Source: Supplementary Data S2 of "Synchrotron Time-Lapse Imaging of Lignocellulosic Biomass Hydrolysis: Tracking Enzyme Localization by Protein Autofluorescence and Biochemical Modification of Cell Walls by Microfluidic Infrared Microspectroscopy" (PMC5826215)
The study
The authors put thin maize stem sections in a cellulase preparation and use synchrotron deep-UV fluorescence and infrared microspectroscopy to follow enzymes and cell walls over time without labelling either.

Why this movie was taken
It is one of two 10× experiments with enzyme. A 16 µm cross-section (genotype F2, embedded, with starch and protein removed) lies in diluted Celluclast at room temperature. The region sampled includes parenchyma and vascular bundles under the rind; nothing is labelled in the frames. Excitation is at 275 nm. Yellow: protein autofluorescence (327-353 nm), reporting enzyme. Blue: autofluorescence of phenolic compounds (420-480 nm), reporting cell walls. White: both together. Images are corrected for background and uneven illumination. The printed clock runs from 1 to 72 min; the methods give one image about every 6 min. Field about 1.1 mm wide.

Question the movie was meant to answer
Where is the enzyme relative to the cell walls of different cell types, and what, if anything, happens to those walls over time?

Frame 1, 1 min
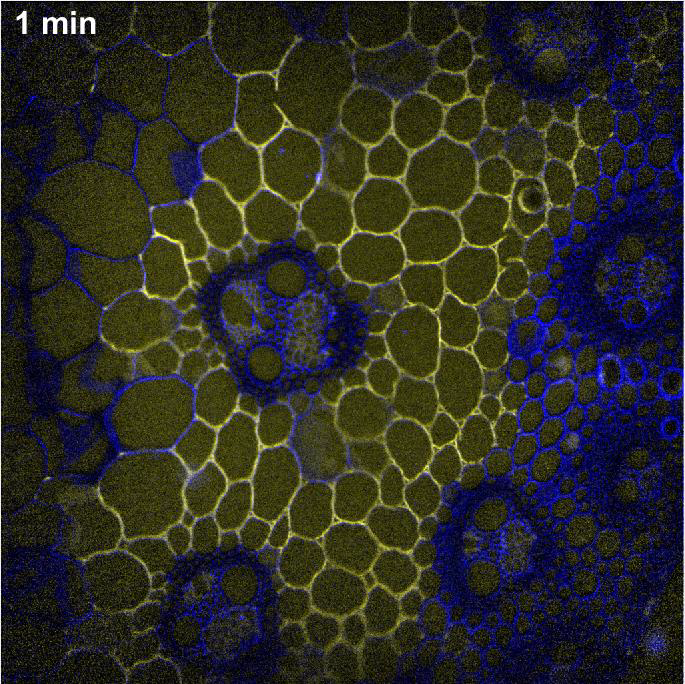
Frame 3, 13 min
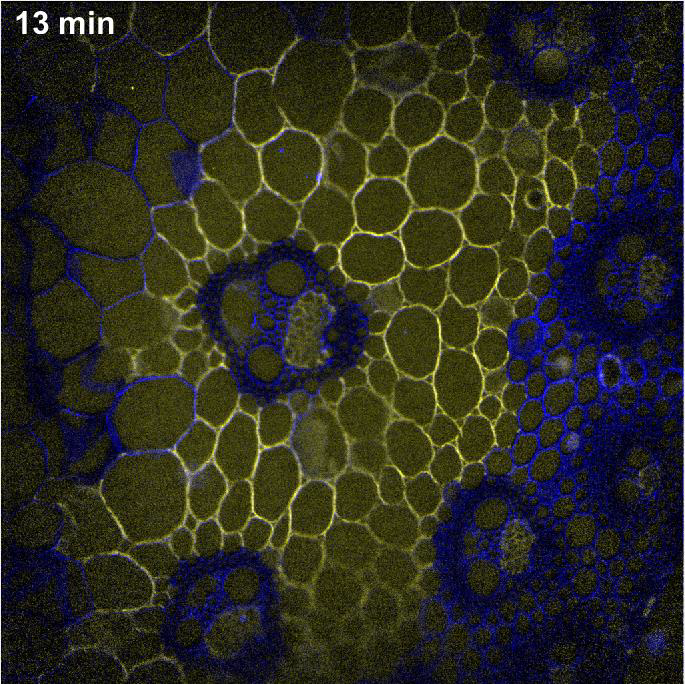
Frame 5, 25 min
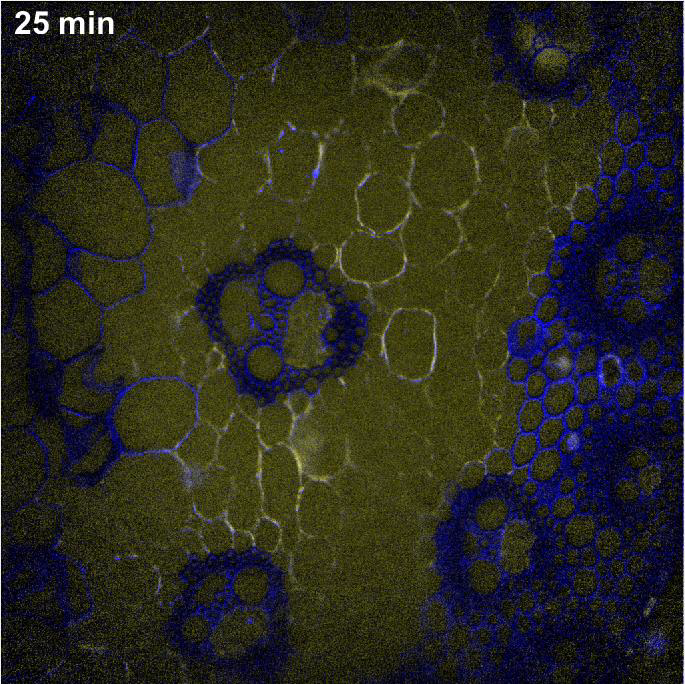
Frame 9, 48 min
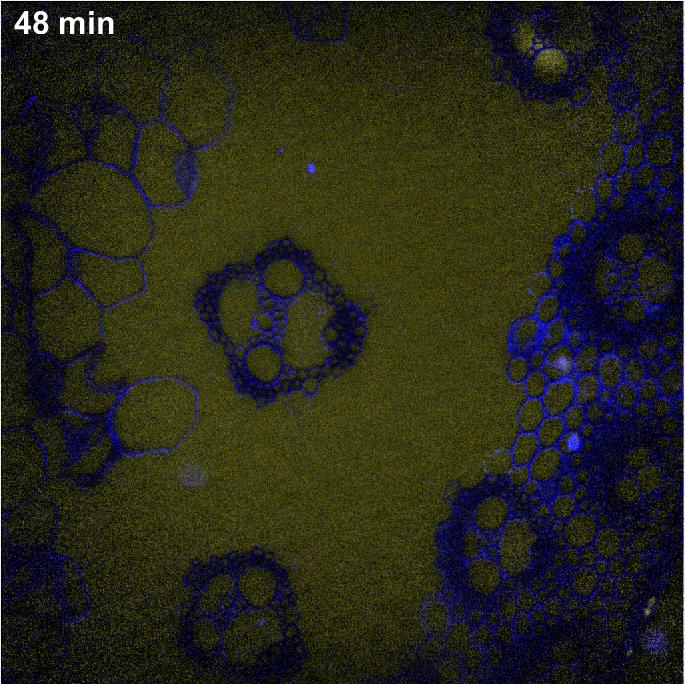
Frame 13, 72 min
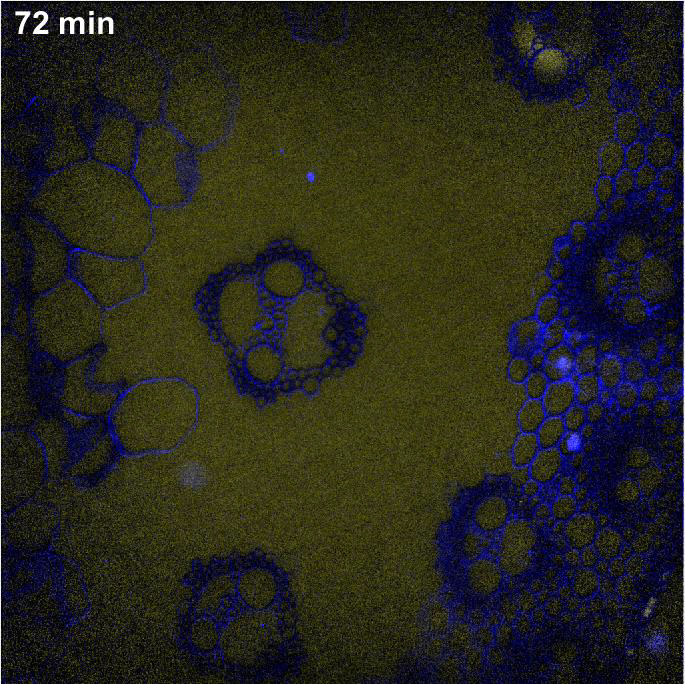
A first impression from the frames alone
One parenchyma cell resists as a unit while walls joined to it dissolve back to its outline. Seen: this cell stays nearly closed through 72 min, although its enzyme-coated neighbours are mostly gone by 30 min and pale walls joined to it are trimmed to its contour. It is bathed in protein-containing solution on both faces. Known: each cell lays down its own wall layer on its side of the middle lamella. Inference: resistance may be set cell by cell, as if this cell lignified or cross-linked its wall independently of its neighbours. Residual embedding medium in one lumen is a duller alternative.

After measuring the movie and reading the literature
Resistant pith cell keeps its whole outline
When enzymes digest a maize stem slice, a resistant pith cell keeps its whole outline while walls joined to it vanish, and the walls it shared with vanished cells usually lose about half their natural glow.

In a maize stem section bathed in cellulase, one large cell below and pithward of the central bundle keeps a closed blue outline for the whole series, while the enzyme-coated walls that join it vanish between 25 and 42 min on the clock. The first reader saw this correctly. The cell is not a lone survivor: it stays joined to other enzyme-free pith cells and belongs to a row that persists. The source paper classes this tissue as lignified and recalcitrant, and its Figures 5 and 6 show this very cell. Survival is therefore ordinary.

Two tests asked what happens within the shared walls. The first, whether enzyme sits only on the neighbour's face, did not hold up. The channels are offset by about 1.5 pixels. After correction, enzyme leaned outward on 11 of 11 facets in at least one early frame, clearly on about 8. But 168 control edges between degradable cells are just as lopsided, so offset or wall tilt could account for the rim.

The second test gave a difference. In five boundary cells, three here and two in S3, the 11 facets facing dissolved cells kept 29-79% of their phenolic glow, median 43%, with eight below half. Six facets between resistant cells kept 67-123%, none below half. The ranges overlap: this cell's south facet kept 79%, more than the 74% of its west control. The cells were picked because they survive, and S3's lower-left boundary is ragged, so complete outlines are not universal.

A composite wall, with the neighbour's digestible layer stripped and the resistant cell's own layer kept, would explain the loss and fits plant anatomy. So would extraction of phenolics from a uniform resistant wall, or loss of stray light from a bright neighbour. Without a no-enzyme movie, spectra of these walls or 40x images of this boundary, the choice is open. Embedding medium in the lumen is unlikely because the lumen is as bright with enzyme solution as its surroundings.

The claim that each cell sets its resistance independently is not supported: resistant cells form a contiguous zone, and no composition was measured on this cell. What is supported is narrower. The zone's edge follows cell outlines around the measured cells, and most of their freed walls lose glow.

The paper says that lignified walls showed no change. Its curves follow enzyme signal, not wall glow (Figures 7 and 8), and I found no analysis of boundary walls. This is a modest qualification and a new case of a known kind. A 40x series at this boundary, followed by electron microscopy, would decide it.

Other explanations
1. Uniform resistant wall from which enzyme removes some phenolics, or which loses light contributed by bright neighbouring material: about 30%. It fits the same blue loss and is not excluded.
2. Uniform resistant wall simply unaltered, as the source's wording implies: about 15%. Against: 8 of 11 dissolving-facing facets lost more than half their blue, against 0 of 6 between resistant cells. For: overlap of ranges (S 79%, N 65%; resistant 67%, 74%).
3. Bleaching, focus or movement: about 10% as the whole cause. Bleaching does not by itself depend on which neighbour a facet faces; freed facets may move or tilt out of focus, and the cell did shift 2-2.5 px. S3 also dims at its left edge.
4. Residual embedding medium: about 3% in the lumen, where red equals the neighbouring solution (about 62 against 64). A thin coating on the wall is untested.
For the apparent outer enzyme rim alone, channel offset and wall tilt are sufficient.

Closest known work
PMC5826215 (source, opened) is the nearest: same section, survival of enzyme-free lignified pith cells, separation of adjacent degradable walls. Left as new: the facet-by-facet blue loss on boundary walls (11 facets against 6).
PMC3068087 (opened by passages): in sugar cane, lignin and hydroxycinnamates differ by cell type, are highest in middle lamella and corners, and less lignified pith is digested more. Differs: bulk digestion, no shared-wall imaging.
Not opened, title and opening only: PMC7027918 (PIRIN2 acts on lignin non-cell-autonomously), PMC8712689, PMC5725715, PMC12098441, PMC7154748. Ding et al. 2012 and Jung and Casler 2006 are known here only through the source. One-sided digestion up to a lignified middle lamella is, from memory, familiar in rumen-digestion microscopy; not checked.

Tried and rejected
One-face enzyme binding: first looked convincing, then failed a control on 168 edges from the automatic segmentation, where ordinary walls are as lopsided; the control walls are also brighter, so their scatter may overstate the error, but the claim is withdrawn as a finding. One degradable control cell also showed lopsided quadrants. Uncorrected channel profiles put enzyme on the wrong face for SE and S. Automatic edge census: enzyme-excluding edges kept a median 0.81 of blue and strongly coated ones 0.03 in S2; in S3 0.37 and 0.02, so enzyme-excluding edges also lose much blue there. It includes bundles and false lumen edges and is only a sanity check. Early scripts failed or were swamped by warnings.

